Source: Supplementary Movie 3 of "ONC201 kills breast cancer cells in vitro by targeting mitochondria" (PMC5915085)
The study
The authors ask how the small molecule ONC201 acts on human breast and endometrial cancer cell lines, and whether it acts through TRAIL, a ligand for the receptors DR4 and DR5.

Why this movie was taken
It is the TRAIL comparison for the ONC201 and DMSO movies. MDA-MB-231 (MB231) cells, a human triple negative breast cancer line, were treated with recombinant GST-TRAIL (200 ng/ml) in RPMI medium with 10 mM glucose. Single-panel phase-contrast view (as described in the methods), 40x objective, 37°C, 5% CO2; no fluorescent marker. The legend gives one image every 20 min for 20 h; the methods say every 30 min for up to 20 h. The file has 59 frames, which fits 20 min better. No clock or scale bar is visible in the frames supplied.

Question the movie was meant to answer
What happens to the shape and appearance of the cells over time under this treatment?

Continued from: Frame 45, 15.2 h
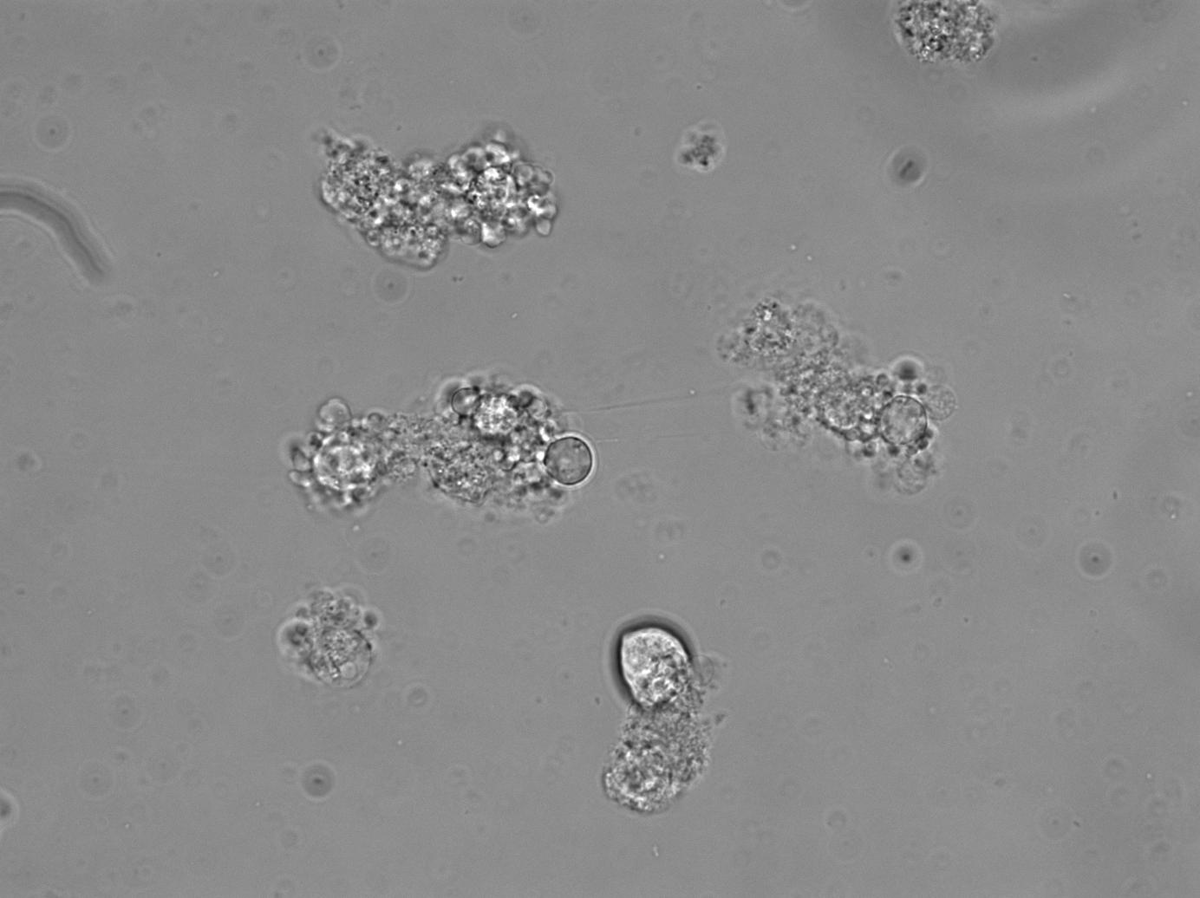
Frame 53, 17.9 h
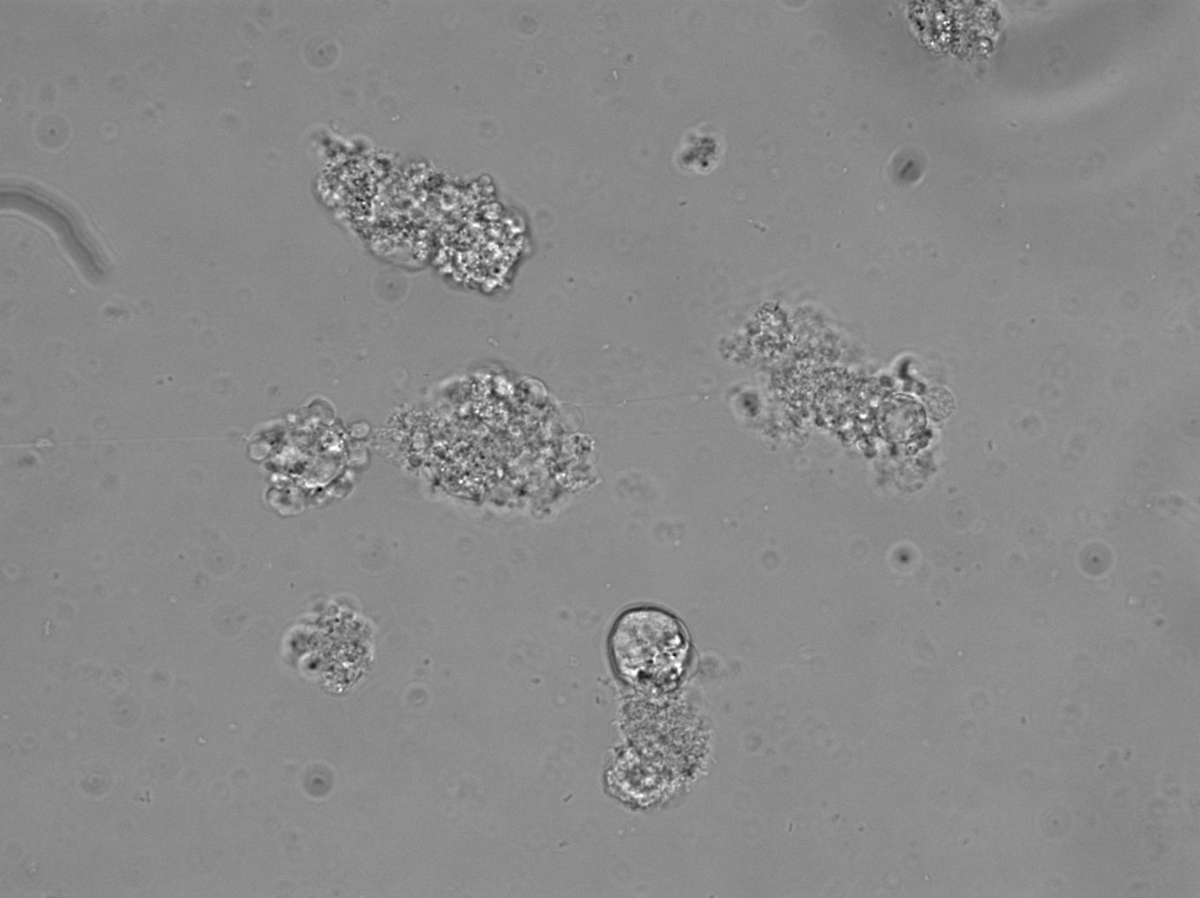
Secondary necrosis has now probably claimed most of the central mass. Its dense smooth sphere is intact at 16.2 h, but by 16.6 h only granular material lies there, so rupture is likelier than slow shrinkage, though detachment is possible; its long stability was only a delay. The bright, blebbed body above it rounds into a smooth, vacuolated sphere by 16.6 h and collapses into granules by 17.2 h, repeating the swell-then-lyse sequence, probably as ion pumping fails and water enters.

The cell beside this mass still changes its clear lobes, but by 17.6 h it has moved away from the mass, with fine strands remaining, perhaps retraction fibres. Loss of mechanical support from its lysed neighbours may have freed it. The upper mass loses most clear lobes at its remaining active end, which turns finely knobbly and swings round.

The bottom pair's upper cell rounds from its tapered shape by 15.5 h, and its dark rim thins by 17.9 h. Swelling is plausible, as is a change of focus, but its outline remains continuous, so lysis is not shown.

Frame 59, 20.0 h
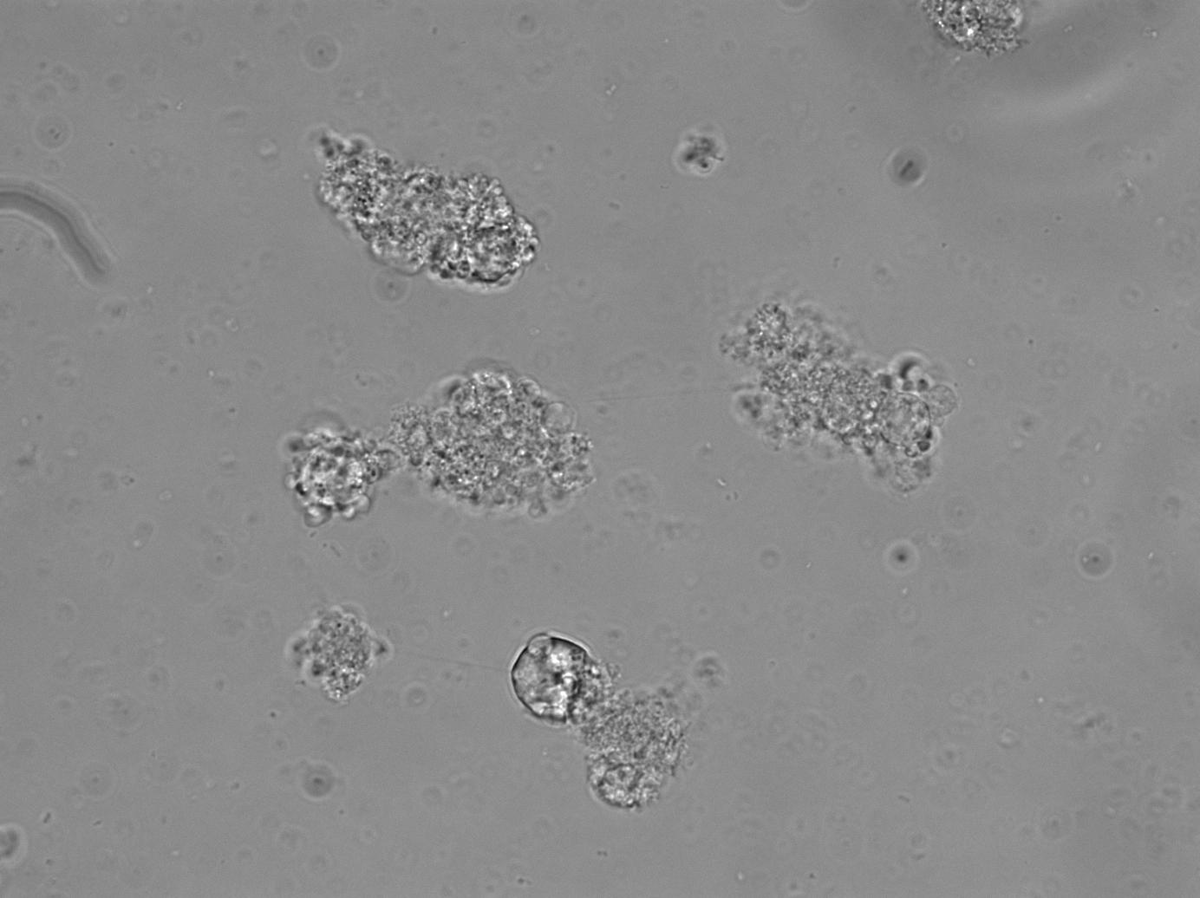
By the end, most cells are inert remains, and only a few bodies still change shape. The lower solitary cell and right-hand group stay granular and nearly fixed, as expected once lysis is complete.

The bottom pair's upper cell has not lysed: it swings sideways around its granular partner, partly dragging it, shows large clear compartments by 18.6 h and becomes angular with a small cap by 19.3 h. Its dark rim is strong again by 18.6 h, so the earlier thinning was not lasting loss of density. Its sharp, continuous outline argues for a still-sealed membrane, while the compartments are probably swollen vacuoles or internalised blebs. A fine strand toward the lower solitary remains may be pulling it.

The cell beside the central mass trades broad lobes for tighter knobs and returns toward the mass. A beaded strand joins the two at 18.3 h, so it was still tethered rather than freed, as I suggested. The strand on its far side has disappeared, so released tension may have let it recoil. The upper mass still rearranges knobs at one end. No cell respreads, consistent with TRAIL-induced apoptosis followed by secondary necrosis, though this movie alone cannot prove the cause.

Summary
MDA-MB-231 cells stay flat by balancing integrin adhesion and actin protrusion against actomyosin contraction. Treatment, probably TRAIL, is known to activate caspase-8 and caspase-3 through DR4/DR5. Caspase-cleaved ROCK1 then raises contraction (PMC8087448), which would explain the sequence here.

At 0 h most cells were spread with ruffled margins, though two were already rounded. Several cells rounded and blebbed by 0.7 h, and most had lost their spread shape by 3.4 h. Timing varied, and early contraction could reverse: one central cell blebbed at 0.7 h, was flat by 1.0 h and blebbed again by 2.4 h; the granular cell blebbed at 0.7–1.4 h, relaxed by 2.4 h and blebbed again at 4.1 h. Another kept crawling until 4.5 h, rounded at 4.8 h and blebbed by 5.2–5.5 h.

Blebs kept forming and retracting for hours, so many cortices still contracted and membranes were probably sealed. One body that had drifted in turned pale and granular from about 4.1 h; from about 7.9 h, other cells one by one swelled or lost density and became granular, probably through secondary necrosis. By 20 h most were inert remains; a few bodies still changed shape, and none had lastingly respread.

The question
The movie answers the shape question clearly. Spread cells (0.0 h) withdraw their protrusions, round up, bleb (0.7–5.5 h), cluster into lobed masses (9.7 h) and mostly end as granular remains (20.0 h). This is apoptosis-like morphology, followed by probable secondary necrosis.

It answers the cause only partly. In the paper's DMSO movie most cells still crawl and stay spread at about 13 h; rounded and a few blebbing cells become more common later, but spread cells remain at the end. In the ONC201 movie cells stay spread for about 7 h, then contract, bleb and balloon. Mass blebbing within the first hour is therefore peculiar to this movie and fits TRAIL on a TRAIL-sensitive line (PMC8762273). But those two movies used galactose medium, so neither is a matched control; at least one cell looked apoptotic at the start, and no marker reports caspase activity or membrane permeability. A glucose DMSO control and caspase or DR5 blockade would settle it. Few cells are in view and some bodies drifted in, so a death rate cannot be taken from it.

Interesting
1. Neighbours died hours apart, and cells relaxed or pushed out protrusions again at 1.0–2.4 h, 2.8 h and 3.4–4.5 h. Cells may differ in receptor, caspase-8 or inhibitor levels, with early contraction still reversible. The timing difference and the reversals are clear, their cause a guess. A live caspase-8/caspase-3 reporter plus TRAIL washout would test commitment.

2. Late lysis was abrupt and mostly unsynchronised: one cell began to swell at 12.8 h, was a pale, thin-walled sphere at 13.1–13.4 h and wreckage by 13.8 h. Rupture could be passive osmotic failure or active, through NINJ1, which in other work is activated by swelling and drives secondary necrosis (PMC10657445), or through caspase-cleaved gasdermin E. I am fairly sure of rupture, unsure of mechanism. Propidium iodide imaging with NINJ1 or GSDME knockout would separate these.

3. The bottom pair's upper cell blebbed from 0.7 h, was largely smooth and round from 2.8 to 5.5 h, blebbed again from 5.9 h and was still sharply outlined at 20 h. Its early blebs make a paused apoptosis likelier than a stalled mitosis, and it resisted lysis longer than its neighbours. Confidence is low; H2B and caspase reporters with a permeability dye would decide.

